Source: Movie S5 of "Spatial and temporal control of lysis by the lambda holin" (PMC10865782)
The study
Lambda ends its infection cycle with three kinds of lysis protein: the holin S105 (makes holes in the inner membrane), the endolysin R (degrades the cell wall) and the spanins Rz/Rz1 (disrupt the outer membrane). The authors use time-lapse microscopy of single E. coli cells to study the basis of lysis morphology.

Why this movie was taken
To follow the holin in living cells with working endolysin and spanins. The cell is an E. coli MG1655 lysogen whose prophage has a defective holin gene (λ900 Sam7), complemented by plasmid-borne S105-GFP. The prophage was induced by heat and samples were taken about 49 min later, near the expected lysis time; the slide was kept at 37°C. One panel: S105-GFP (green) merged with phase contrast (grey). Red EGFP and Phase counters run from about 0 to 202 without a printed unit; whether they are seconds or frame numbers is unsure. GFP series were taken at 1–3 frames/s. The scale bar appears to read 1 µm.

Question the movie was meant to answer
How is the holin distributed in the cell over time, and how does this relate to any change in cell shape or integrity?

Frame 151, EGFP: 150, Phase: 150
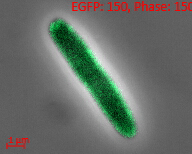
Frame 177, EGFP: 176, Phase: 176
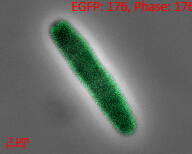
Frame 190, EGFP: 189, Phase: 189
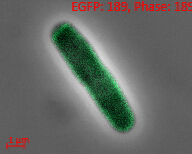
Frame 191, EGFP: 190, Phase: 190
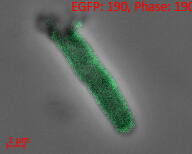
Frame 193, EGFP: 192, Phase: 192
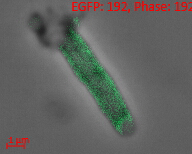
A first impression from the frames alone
The cell rounds up before it bursts, widening and shortening at nearly constant envelope area. From frame 151 to 190 the rod widens by about 16% and shortens by about 8%, without a local balloon. Combining the measurements in the notes, width at frame 190 is about 1.1 times and length about 0.89 times the value before contraction. Width times length is therefore almost unchanged, while volume is up by roughly a tenth. A wall losing its hoop stiffness inside membranes of limited area would do this, and rupture might come when the spare area runs out. R cutting the wall over much of its surface is the likely cause, but R is not labelled. This gives a visible interval between wall softening and rupture.

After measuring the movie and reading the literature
Infected cell gets fatter and shorter before bursting
In three of the four filmed E. coli cells that burst under lambda's normal set of lysis proteins, the rod became about 10-20% wider and 3-11% shorter in the last several to thirty seconds, which suggests, but does not prove, that the cell wall was weakening well beyond the spot that finally broke.

What is missing comes first: no opened movie lacks endolysin or labels the wall, and there are four usable cells. The cause is therefore untested; the shape change itself is not in doubt.

Seen. In the main movie, between frame 151 and rupture after 190, the whole rod widens by 16-17% and shortens by about 8%. Phase and GFP edges agree, and all positions along the rod take part. The same opposite change occurs in S6 (width +10%, length -3%) and in untagged wild-type lambda, S7 (width +9 to 11%, length -11%). S1 clip 1 is too coarse and shows no width change. The count is 3 of 4 spanin-positive lysing cells. The S6 length fall is the weakest item: at two of three thresholds it is within that cell's earlier fluctuation.

Corrected. Area is not constant during the interval. It grows 7-9% in the main movie and the silhouette grows 7-8.5% in S6; only S7 keeps w x L within 2-3%. The first reader's near-equality is a comparison with the peak at frames 80-85, before a contraction. Volume gain over 151-190 is 19-30%, not a tenth. Width starts rising by frame 132, well before length falls at 160, but this early phase appears in 1 of 3 cells. The interval is about 30 s here, 20-25 s in S6 and 5-9 s in S7.

Explanation. In S7 sustained thioflavin T entry (159) coincides with or precedes shortening (159-170) and precedes widening (175-181). Secreted endolysin rounds cells the same way (S2). I favour R weakening the wall over much of the rod, with residual pressure rounding it (about 65% for the late phase). Against it: 80% of spanin-defective cells lose shape first at a pole. Early widening precedes the paper's mean hole time and is more likely osmotic recovery. Whether rupture comes when membrane area runs out is undecided; S8 reaches twice its volume unruptured, but without added area.

Source and literature. Fig 4B prints this movie and shows the wider cell without comment. The paper describes such rounding only for secreted endolysin, spanin-defective or EDTA-treated cells, while Figs 1B and 8 draw local wall loss in an unchanged rod. P. aeruginosa rods also round and then explode through an endolysin (PMC4834629). This is a new case of a known kind: measured whole-rod rounding before normal lambda rupture, in three cells.

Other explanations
(1) Osmotic swelling, or recovery from the contraction at frames 83-105, without wall cutting: about 25% for the late phase, 60% for the early phase. For: early widening with unchanged length, return of volume toward the earlier peak, volume gain in 3 of 3 cells. Against: length falls below every earlier value in the main movie and S7, not expected for swelling of an intact wall. No test without R.
(2) Focus or edge-threshold artefact: about 3% for the main movie and S7; about 15% for the small length fall in S6. For: a refocus at frames 45-47 shifts width about 3%. Against: opposite signs of the two changes; agreement across criteria.
(3) Bleaching in the merged image: about 1%. Against: measured in the red component; GFP rims separate too; S7 has no GFP.
(4) Tilt of the rod: about 3%. Explains shortening but not widening at all positions.
(5) Area-limited rupture: about 15%. For: final area equals the pre-contraction peak within 0-3% in the main movie; w x L flat within 2-3% in S7. Against: area rises 7-9% in the main movie and 7-8.5% (silhouette) in S6.

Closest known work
PMC10865782 (source, opened): nearest. Same uniform shortening and widening, attributed to endolysin, with secreted R and in some spanin-defective or EDTA-treated cells. What is left as new: the size and timing of the change before rupture in normal holin-endolysin-spanin lysis, in 3 cells.
PMC4834629 (opened, passages): P. aeruginosa rods turn round in under 5-10 s and then explode (150 events), dependent on endolysin Lys. Same round-then-burst sequence and proposed wall loss; differs in species, full rounding, and round cells keeping intact membranes.
PMC12162936 (opened, passages): T4 holin and endolysin in E. coli; spherical cells taken as the sign of endolysin release. No per-second widths or lengths in the passages read.
PMC8372035 (opened, passages): beta-lactam lysis of E. coli, membrane area limits bulging; local bulges over minutes.
Older lambda spanin papers were not found by search and not read.

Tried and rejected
Constant area over 151-190: rejected in the main movie and in S6; holds only in S7. My earlier statement that S8 argues strongly against area-limited rupture: withdrawn, since S8 doubles volume without increasing estimated area; it moves and has a pole bay as well. Early slow widening as a general feature: not kept; 1 of 3 cells (S6 rises clearly only from frame 48, S7 from 175-181). Interval of ~30 s as general: not kept; on their counters about 30 s in the main movie, 20-25 s in S6, about 5-9 s in S7. The first S7 onset test failed because it included a ruptured frame; rerun in a check. S7 onset depends on baseline, because width has a small earlier rise and dip (frames 116-155). S1 clip 1: no width change, length -3%, too coarse. S2 frame 1 merges two cells, ignored. Focus, bleaching, tilt: rejected as sole causes.

